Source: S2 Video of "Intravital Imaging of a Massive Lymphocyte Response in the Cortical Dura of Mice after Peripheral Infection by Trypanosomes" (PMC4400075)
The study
The authors infect mice by intraperitoneal injection with Trypanosoma brucei brucei, the parasite used to model sleeping sickness, and use a two-photon microscope to film parasites and immune cells in the meninges and superficial brain of anaesthetised mice. They image through thinned skull, so no hole is made and the tissue stays intact.

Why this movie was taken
It is part of the basic description of trypanosomes in and around meningeal blood vessels, 26 days after infection. Trypanosomes are fluorescent (red); the caption does not say which red label or mouse strain was used, but most of the study uses C57BL/6 mice and parasite strain GVR35. A green marker injected into the blood labels plasma; leukocytes exclude it and appear dark within it. The fainter green fibre-like signal and the blue dots are not explained in the caption. Single panel, real time, about 0.12 s per frame, 100 frames, about 12 s by the printed clock. No scale bar.

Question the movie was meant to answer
Where are the trypanosomes relative to the blood vessels, and how do trypanosomes and leukocytes each behave over these seconds?

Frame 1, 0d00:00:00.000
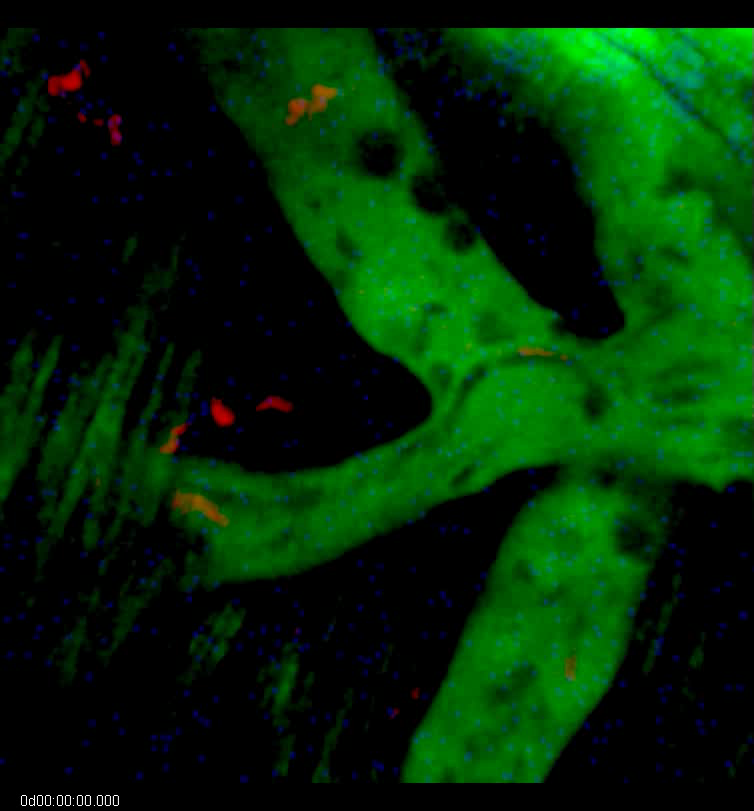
At day 26 of infection, *Trypanosoma brucei* occupies both the blood and the tissue of this mouse's meninges. Several broad, branching vessels, probably venules, join at a junction. Their plasma marker stops sharply at most walls, so the endothelium shows no obvious bulk leak here, although parasites also lie outside.

Two groups of trypanosomes and two single cells sit in marker-free tissue beside the vessels. Others overlap the plasma and are probably intraluminal, though one optical view cannot exclude parasites just above or below. Each swims by beating a flagellum attached along its body, so in blood its own motion must be separated from flow. The thin parasite at the junction lies along a curved dark line, perhaps a boundary between merging streams; flow during scanning could also have stretched its image.

Leukocytes exclude the marker: three round voids line one wall of the upper vessel, as expected if they are adhering or rolling on inflamed endothelium. Smaller voids and streaks may be red cells, which also exclude plasma dye. The faint fibres outside are probably dural collagen. The coming seconds will test which cells hold position, crawl, swim or are carried away; one frame cannot show this.

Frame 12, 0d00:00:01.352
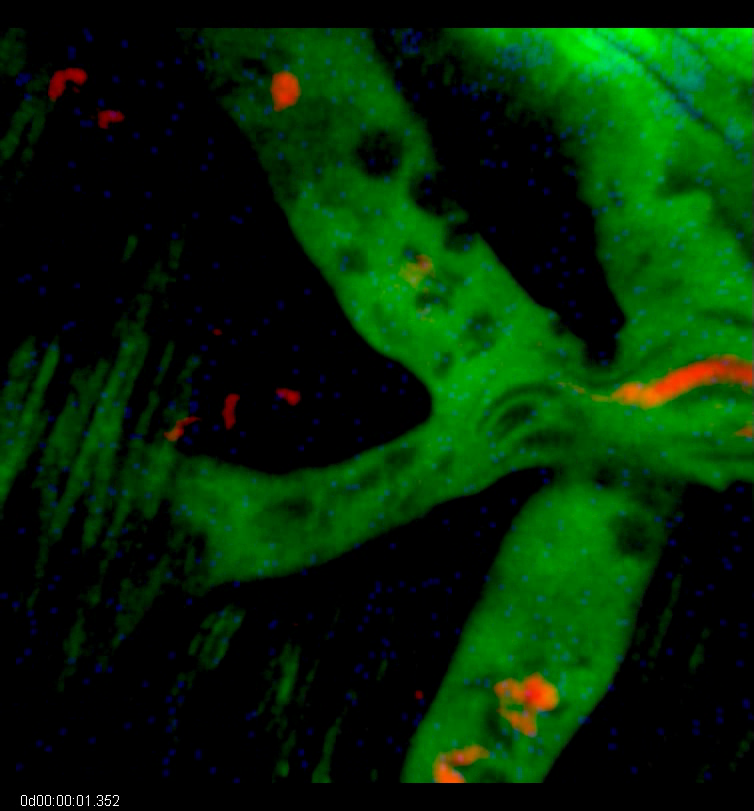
Blood flow now separates the two parasite populations. Trypanosomes overlapping the plasma shift or are replaced within 0.12 s, confirming that they are mostly intraluminal. *T. brucei* swims persistently in blood at only about 20 µm/s (PMC12136433), too slowly for this turnover, so the bloodstream carries them. In the upper vessel, successive parasites, if matched correctly, step away from the junction by about two to four leukocyte widths per 0.12 s. In the lower vessel, one keeps its compact form for three scans and steps toward the junction by just under one width each time. The left branch gives no clear direction. The long streak at the junction is probably one or more parasites smeared by flow during the scan; the changing dark arcs are probably red cells stretched likewise, which weakens my idea of a boundary between streams.

The trypanosomes outside the vessels stay within about a body length of their starting places but bend, straighten and foreshorten, as expected of flagellar beating in cells hindered by tissue fibres.

The three leukocytes along the upper vessel hold position against this flow, as does a fourth void by the lower vessel's wall. Typical rolling should have shifted them noticeably, so firm adhesion, or crawling too slow to see, now fits better.

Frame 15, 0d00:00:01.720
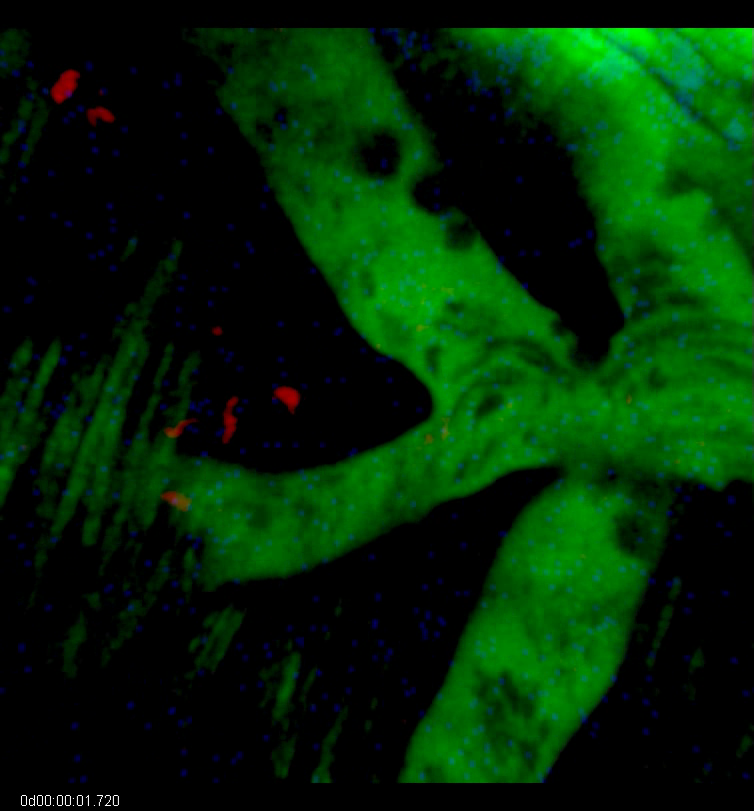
The bloodstream delivers trypanosomes unevenly: parasites crowded the junction and lower vessel at the start of this interval, yet within 0.4 s almost none remain in the plasma. They were probably carried out of view or out of the focal plane. The junction streak changed shape and then vanished, while dark arcs still curve around the tissue wedge. This supports parasites and red cells smeared along the flow, rather than a fixed structure. One parasite now overlaps the far end of the left branch, where the plasma marker fades among the fibres. It may be the one seen mid-branch a frame earlier, which would mean flow away from the junction, but I cannot match them securely.

The extravascular parasites remain and keep changing shape: one beside the junction shows a broader, curved body, its neighbour lengthens, and one farther away becomes compact. Their flagella are probably bending and turning them with little net progress.

All four presumed leukocytes still hold their places as the blood cells around them turn over, strengthening the case for adhesion.

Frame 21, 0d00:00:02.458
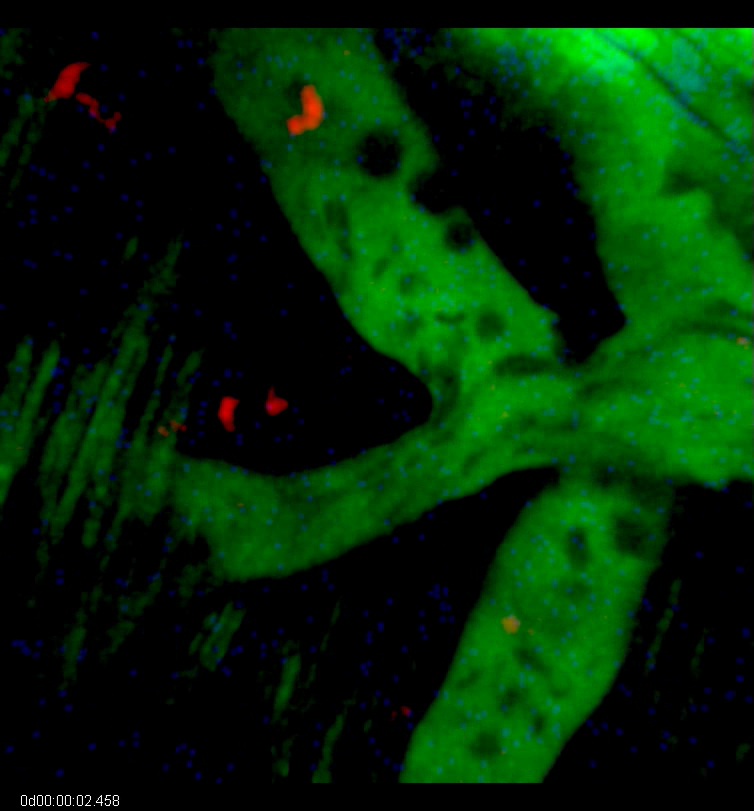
The bloodstream carries a new batch of trypanosomes through, and some can now be followed tentatively. In the left branch, successive sightings lie nearer the junction from one scan to the next, starting at the fibre-covered end. This hints at inflow, against my earlier suggestion, but a series of different cells passing too fast to follow could give the same pattern, so direction there is open. In the upper vessel, a hooked parasite moves away from the junction by about one to two and a half leukocyte widths per 0.12 s over three scans, faster than swimming is known to allow. Blood therefore probably leaves through the upper vessel. One sighting to the next in the lower vessel again hints at flow toward the junction.

Beside the vessels, trypanosomes flex but hardly travel: the far pair lengthens, one near the junction folds and unfolds, and its neighbour among the fibres fades, probably leaving focus. A faint one beside the lower vessel brightens.

The four presumed leukocytes remain fixed, while smaller voids turn over as passing blood cells would.

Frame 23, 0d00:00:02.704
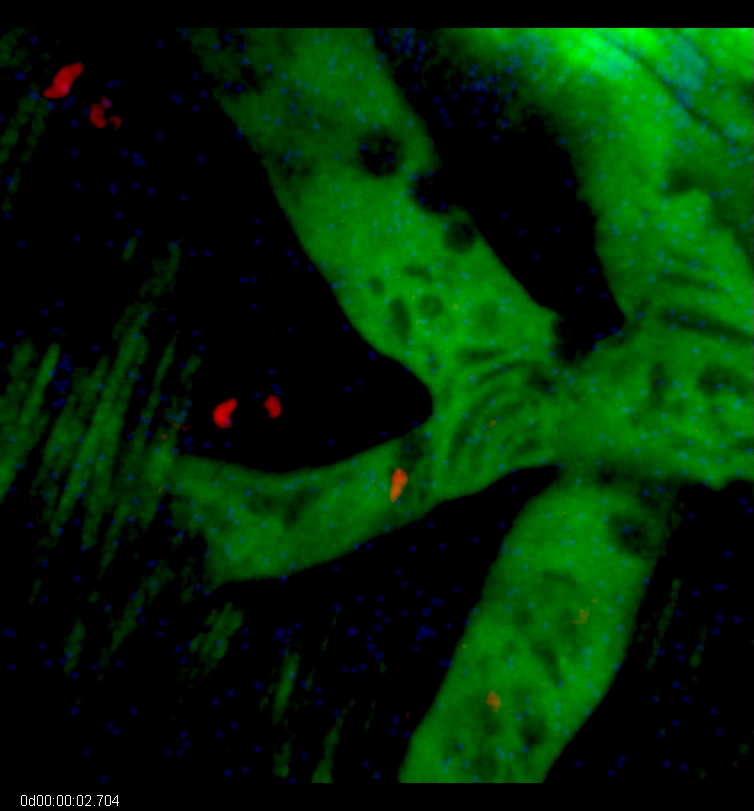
The bloodstream sweeps a brief burst of trypanosomes through the trunk on the far side of the junction: two large streaks fill it for a single frame, then are gone 0.12 s later. Their stretching along the vessel and the fresh set of dark arcs at the junction again fit parasites and red cells smeared by rapid flow. In the upper vessel, the hooked parasite moves still farther from the junction and then disappears, supporting outflow that way.

My inflow direction for the left branch is now less secure: a parasite first seen near the junction is next seen, if it is the same cell, farther up the branch. Successive parasites in the lower vessel give no reliable direction either.

The extravascular trypanosomes keep flexing in place. One near the junction curls, and one of the far pair changes from a beaded strand to a compact, broken outline, probably as its body bends out of focus. All four presumed leukocytes stay put through the burst, as expected of firm adhesion.

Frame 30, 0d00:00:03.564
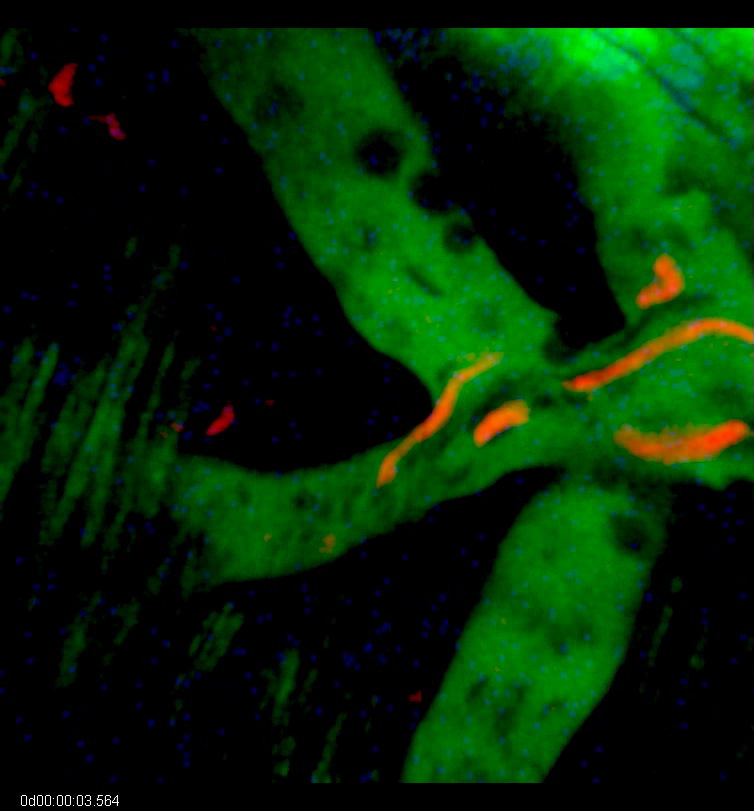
The bloodstream delivers trypanosomes in pulses: the junction fills, nearly empties within 0.12 s, then receives further clusters, with at least five parasites in the junction, trunk and left branch at the end. The longest trunk streak spans about four leukocyte widths, probably longer than one *T. brucei*, and bends with the vessel, so flow during the scan again best explains it.

Outflow through the upper vessel now has a clear track. One parasite enters at the vessel's base and can be followed over five successive scans along one wall to the far end, stepping away from the junction by about one and a half leukocyte widths per 0.12 s and by two and a half at the last step. Sightings in the left branch conflict: nearest pairings point both toward and away from the junction. If the trunk feeds both branches, this is a diverging junction, unusual for venules, so my vessel label is uncertain, although leukocyte adhesion favours venules.

Outside, the far parasite pair keeps bending in place. Near the junction, one parasite lengthens while its neighbour shrinks to a trace, probably leaving focus. All four presumed leukocytes remain attached.

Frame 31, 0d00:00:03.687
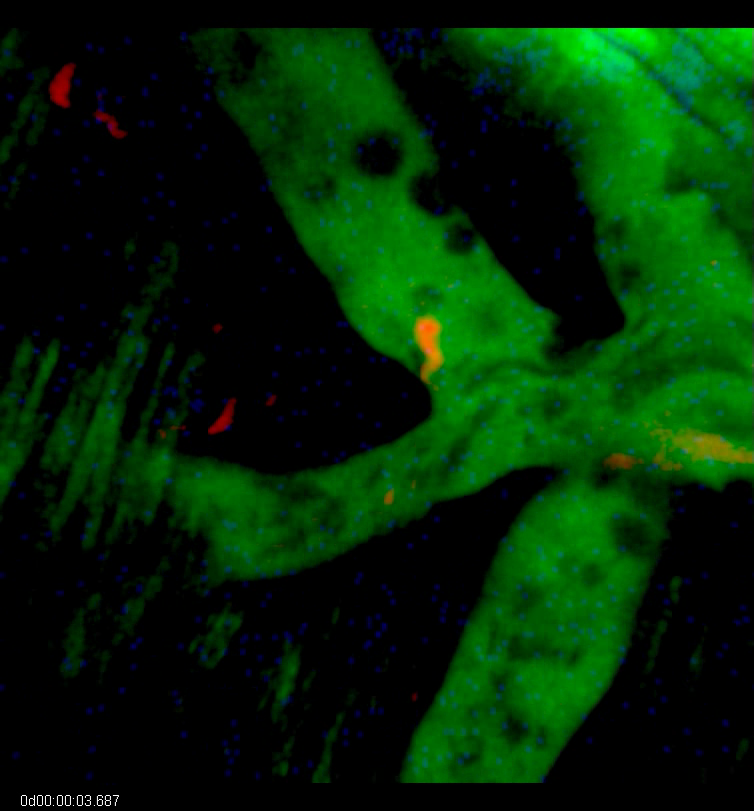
The bloodstream clears the cluster almost completely in 0.12 s. Of the five or so parasites in the junction, trunk and left branch, none keeps its place, and the left branch is left with only specks. One compact parasite now lies where the upper vessel leaves the junction. It may be one of the junction cells turning into that branch, or a new arrival. Dim, grainy signal along the trunk's lower wall is probably from parasites passing out of focus.

Two dark voids in the upper vessel, if matched correctly, have both shifted away from the junction by just over one leukocyte width. This adds modest support for outflow there, while the left branch's direction stays open.

Meanwhile, the three wall-bound leukocytes and the fourth by the lower vessel do not move, consistent with firm adhesion. Outside, one of the far pair changes from a clump to a wavy strand, as a flagellar beat would produce, and the parasite near the junction becomes slimmer and longer. Neither travels appreciably.

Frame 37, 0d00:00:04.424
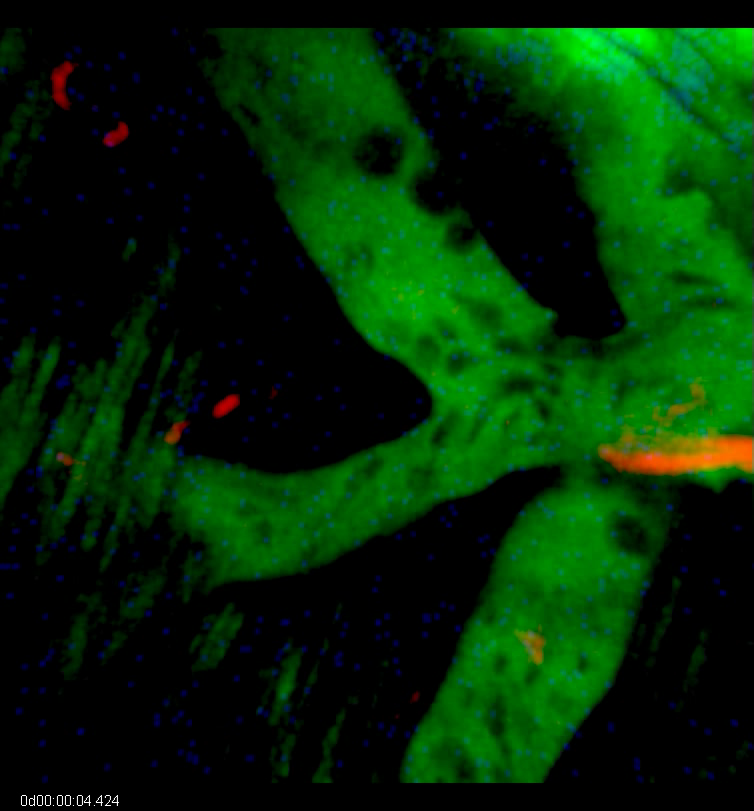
The bloodstream sends a trypanosome streak deep into the left branch: it spans about five leukocyte widths along the branch's upper wall for a single scan and is gone 0.12 s later, probably smeared by fast flow. The branch probably drains outward, since signal at its mouth is followed 0.12 s later by a parasite at its far end, but the cells cannot be matched and the direction stays unproven.

In the upper vessel, parasite signal moves from the base along one wall and off the far end within about 0.4 s. The first step, over five leukocyte widths, may join two different cells, but the later ones all lead away from the junction, supporting outflow there.

The lower vessel seems slower. Its dim parasite shifts by only about a third of a leukocyte width, toward the junction, over the last 0.12 s, and its passing cells look round while those in the trunk smear into arcs.

All four leukocytes hold firm. Outside, one of the far pair balls up, and the faded parasite beside the left branch brightens again, so it had probably only left focus.

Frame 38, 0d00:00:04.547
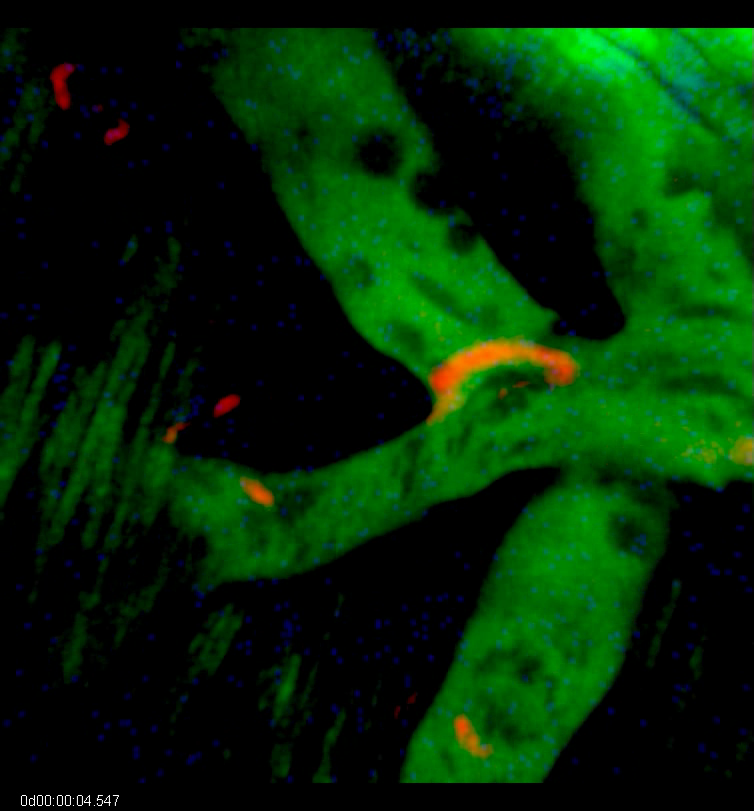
The bloodstream turns over its trypanosomes again within 0.12 s. The long streak along the trunk's lower wall is gone, and a curved one, about four leukocyte widths long, spans the junction and trails around the tissue wedge toward the left branch. If it is the same parasite or group, blood has carried it from the trunk to the divider between branches, which supports the trunk as feeder; its length and bend again suggest smearing by flow during the scan. A new parasite near the far end of the left branch fits outflow there but cannot be traced back.

In the lower vessel, the dim parasite is replaced by a brighter one more than two leukocyte widths farther from the junction. Earlier parasites there stepped toward the junction, so this is more probably a new arrival from upstream than one cell moving back.

All four leukocytes stay attached, and the extravascular trypanosomes barely move, one beside the left branch thinning slightly.

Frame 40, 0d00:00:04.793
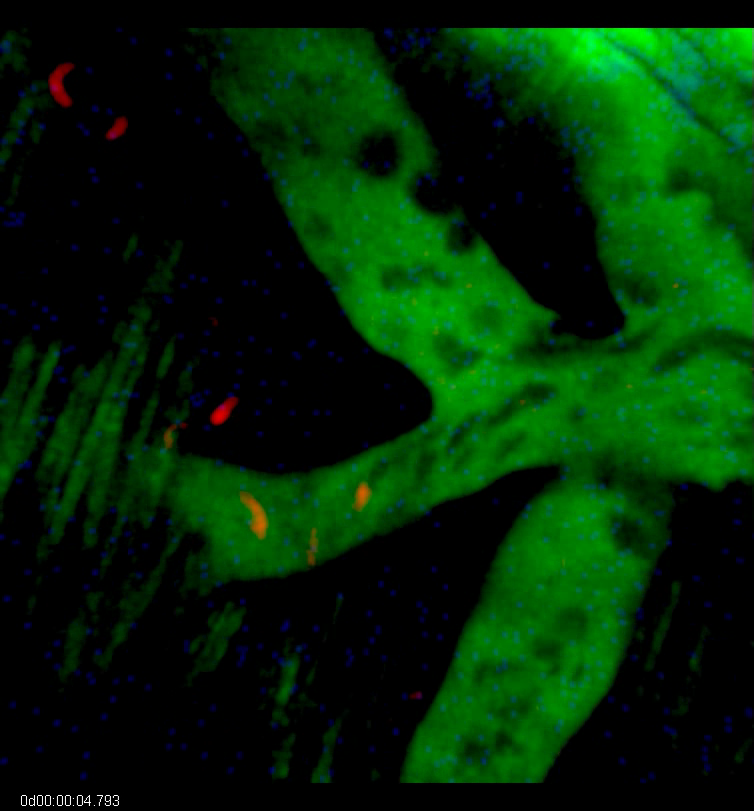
The bloodstream clears its visible trypanosomes and then shows new ones only in the left branch. The long junction streak and the lower-vessel parasite are gone within 0.12 s, leaving only faint specks in the vessels. After another 0.12 s, two distinct parasites and a faint strand occupy the left branch. None was visible in the junction just before, so they either crossed it between scans, entered from the fibre-covered end or came into focus from another depth. Outflow in that branch, and with it the diverging-junction idea, therefore remains tentative. Red cells continue to appear as changing arcs in the trunk, so flow persists when few parasites are visible.

All four presumed leukocytes hold their places, consistent with firm adhesion. Outside, one of the far trypanosomes bends into a crescent and the one beside the left branch lengthens and shifts slightly. Flagellar beating probably drives these changes, with little net travel.

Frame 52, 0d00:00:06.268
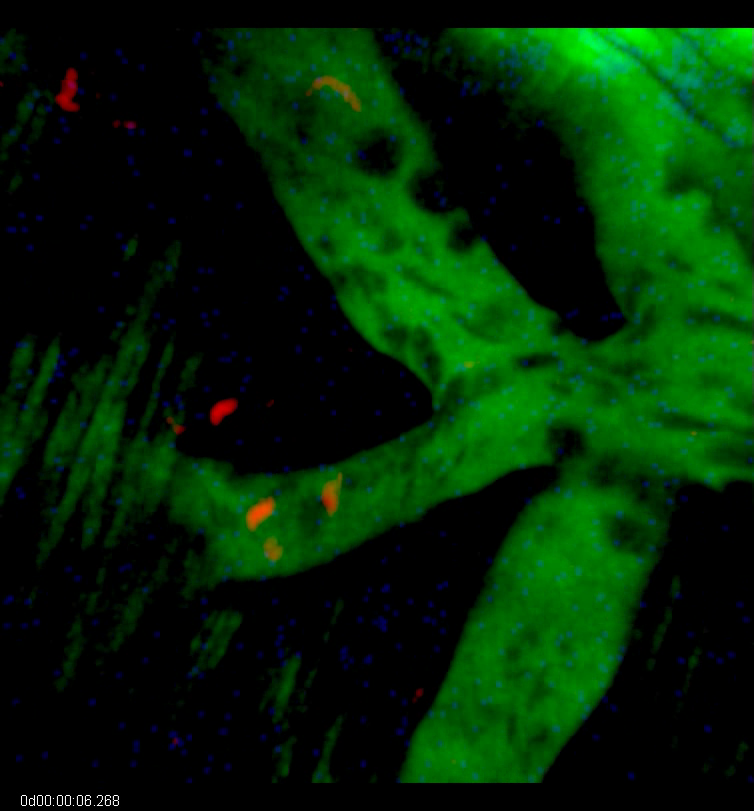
A fifth leukocyte is caught by the vessel wall. A round void about the size of the attached cells enters along the trunk's lower wall, moves more than three leukocyte widths toward the junction in 0.25 s, then only about a quarter of a width in the next 0.25 s, slowing sharply near the mouth of the lower vessel. If it is one cell, this braking fits selectin-like tethering into slow rolling, though the molecules are not shown. It also strengthens the case for the trunk as feeder.

Trypanosomes still come in bursts with near-empty gaps. Twice a streak bends around the tissue wedge into the left branch, the first running most of the branch's length, favouring outflow there. In the lower vessel, two parasites shift together toward the junction by about one and three-quarter leukocyte widths in 0.12 s, and the brighter rear one continues by about the same step: good evidence that this vessel also feeds the junction. It enters close to where the leukocyte slows.

The four earlier leukocytes stay attached. Outside, the far crescent-shaped parasite straightens into a kinked form and its partner fades to a trace, probably leaving focus, while neither travels far.

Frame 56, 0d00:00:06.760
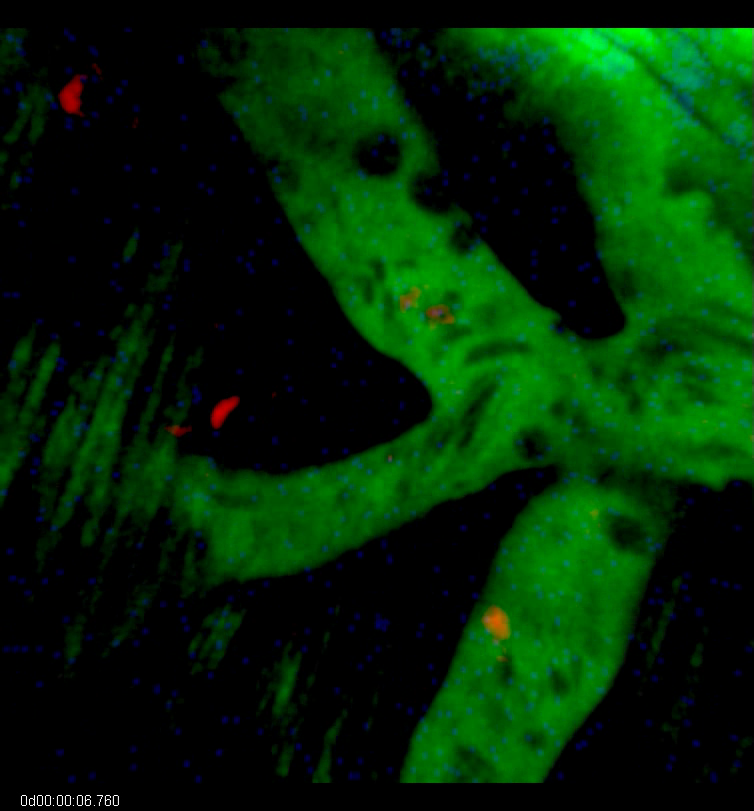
The fifth leukocyte keeps rolling: it creeps on at a fairly even pace, about one cell width in 0.5 s, past the mouth of the lower vessel toward the left branch. Repeatedly forming and breaking adhesive bonds, probably selectin-based, would hold it far below blood speed while flow pushes it along. Because its slow motion is followed continuously from scan to scan, its path is the firmest sign of flow from the trunk toward the left branch along this wall.

In the upper vessel, a trypanosome covers three to four leukocyte widths per 0.12 s and leaves at the far end, more than ten times faster than the roller, confirming outflow there. Lower-vessel parasites take shorter steps, about one and a half widths if matched to their nearest neighbours in the direction of the junction; other pairings are possible. The left branch's three parasites wash out within 0.12 s.

The other four leukocytes stay attached. Outside, the far trypanosome bends into a crescent and the one beside the left branch lengthens slightly, neither travelling far.

